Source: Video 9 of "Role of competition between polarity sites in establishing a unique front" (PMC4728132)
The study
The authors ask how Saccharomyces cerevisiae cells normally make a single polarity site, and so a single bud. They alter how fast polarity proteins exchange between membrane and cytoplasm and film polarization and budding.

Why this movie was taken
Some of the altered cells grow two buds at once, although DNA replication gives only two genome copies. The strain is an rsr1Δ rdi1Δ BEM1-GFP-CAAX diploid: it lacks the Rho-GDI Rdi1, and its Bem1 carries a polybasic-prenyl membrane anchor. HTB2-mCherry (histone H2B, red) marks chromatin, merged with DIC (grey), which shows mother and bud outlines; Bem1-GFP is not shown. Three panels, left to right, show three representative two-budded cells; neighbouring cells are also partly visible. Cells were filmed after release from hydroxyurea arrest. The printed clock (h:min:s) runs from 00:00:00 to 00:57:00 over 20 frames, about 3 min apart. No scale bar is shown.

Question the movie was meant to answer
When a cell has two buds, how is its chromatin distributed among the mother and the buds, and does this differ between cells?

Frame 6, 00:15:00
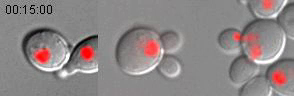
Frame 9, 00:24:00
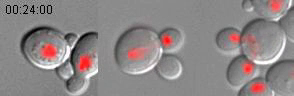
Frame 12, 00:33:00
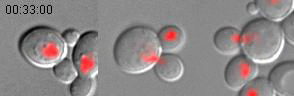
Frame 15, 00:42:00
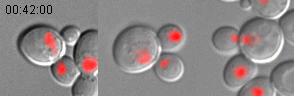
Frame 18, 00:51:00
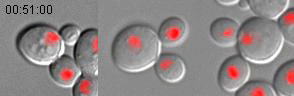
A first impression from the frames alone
Chromatin seems to flow back out of a bud into the mother before the nucleus is split. The left bud holds a compact H2B mass at 00:21:00 to 00:24:00. The bud spot is then smaller and pressed to the neck by 00:33:00 to 00:36:00, while the mass on the mother side of the same neck becomes the larger lobe. The link is gone by 00:45:00. Anaphase delivery into a bud is normally one-way, so a net return suggests that the inward pull was lost or that a stronger pull acted from the mother. Focus changes could mimic part of this, because only one merged plane or projection is shown.

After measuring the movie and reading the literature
Chromosomes briefly slip back from one bud
In one of three filmed yeast cells with two buds, chromosomes that had entered one bud appeared to slip partly back through its neck for several minutes and then move in again before the link broke, but the film cannot show that the bud ended with less than it first received.

The decisive tests cannot be run here: no raw z-stacks, no photoconverted chromatin and no spindle marker. The finding rests on 1 of 3 cells and 1 of 5 bud entries, and one check came out against its stronger form.

A yeast cell replicates its genome once, so a mother with two buds has two chromosome sets for three bodies. In the right-hand cell one set goes to the lower bud and the other is shared between the left bud and the mother. The lower bud holds about as much histone signal as the other two together from 00:33.

The first reader thought the left bud gave chromatin back. A retreat is visible. The bud's share of bud plus mother is about 0.5 at 00:21-00:24, 0.45 at 00:33, 0.27 at 00:36, and 0.37-0.40 once separated. The trough at 00:36 survives neck shifts, thresholds and nine display curves. Between 00:33 and 00:36 the bud loses 3.9k units and the mother gains 3.1k while the lower bud hardly changes. The bud's half-peak edge, measured against its own peak, pulls back from about 11 to 7 px inside the neck and later advances to 13.5.

Several measurements weaken this. In image coordinates the retreat is only 2-4 px, near the 2-px colour resolution, and neck drift adds to it. Total signal varies between frames, and the lower bud itself dips 24%. Across 00:24-00:36 the mother's gain is much smaller than the bud's loss. Most important, under the flattest display curve the starting share is 0.43 and 0.39, against a final 0.37-0.39: a lasting net return is not established. What remains is a temporary slip back followed by re-entry.

It did not repeat. The middle cell also divides one set between mother and bud, but that bud's share rises without reversal; its other bud and the left cell's bud keep their chromatin. No other movie shows chromatin.

The cause is untested. A pull from the mother, a lapse of pull in the bud, or recoil of a stretched nucleus would all fit.

The authors already say that mothers and buds "appeared to fight" over nuclei and leave the mechanism open. Fig 8F shows this cell but stops about 00:30, before the trough; Fig 7 shows no chromatin. The nearest other paper I opened describes chromatin transits through the neck during Cdc20-depletion arrest, ascribed to opposed pulling (PMC5365125). What is left as new is one possible example after the sets have separated, in a two-budded cell.

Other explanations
1. Focus, deconvolution or display scaling as the main cause (about 0.35). For: total signal fluctuates 38k-58k; the lower bud dips 24% over frames 11-13; dim, dispersed mother chromatin at frames 8-9 is likely undercounted, and a flatter display curve removes the net loss. Against: the trough survives all nine curves, the lower bud is steady across frames 12-13 while bud and mother exchange signal, and the half-peak edge also retreats. The DIC rim sharpness (7.4-7.8) does not test fluorescence focus.

2. Chromatin still trailing toward the lower bud (likely contributor before frame 12). For: an arc joins both necks to about frame 10-11 and the lower bud rises 17.6k to 25.2k over frames 9-11. Against: it does not explain the frame 12-13 exchange.

3. Neck misplacement, drift or bud rotation (about 0.15). For: neck drift supplies part of the neck-relative retreat. Against: ±1.5 px does not remove the trough. Out-of-plane rotation is untested.

4. Bleaching: rejected; reference nuclei do not fade and mostly brighten.

5. Passive recoil of a stretched nucleus, with no new pull: not excluded, at least as likely as active pulling.

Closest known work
PMC4728132 (source, opened): same cell; reports the fight and the split set. It gives no direction or timing.

PMC5365125 (nearest other paper; passages opened): in Cdc20-depleted cells chromatin makes irregular "transits" between mother and bud, with spindle pole bodies crossing the neck, ascribed to opposed pulling. Same: two-way chromatin passage through a neck. Different: undivided nucleus, arrest before anaphase, one bud. It cites Palmer 1989/1992 and Thrower 2003 (dicentric breaks) for earlier cases.

What is left as new: one example of a transient back-movement of an already separated set in a two-budded cell.

PMC8116050 (passages opened): multi-budded cells; the passages returned do not treat chromatin reversal. PMC5584168 (queried): no match for neck-return terms. PMC2289680 (Palmer 1992): not in the open collection. PMC8009378 (dicentrics): search listing only. Freisinger et al. 2013: known only from the source's citation.

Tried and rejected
Rejected: bleaching; threshold choice; a 1.5 px neck error as the whole cause; a steady one-way outflow (share wavers and recovers). Withdrawn: my earlier claim that the leading edge moved independently of brightness (fixed threshold), and my compact-to-compact ratio of left over lower bud (0.75 to about 0.43) as proof of net loss, since the lower bud was still filling at frame 9. Came out against: net loss vanishes under the flattest display curve; no reversal in 4 of 5 bud entries. Ten literature searches, open-access titles and abstracts only, found no closer report.

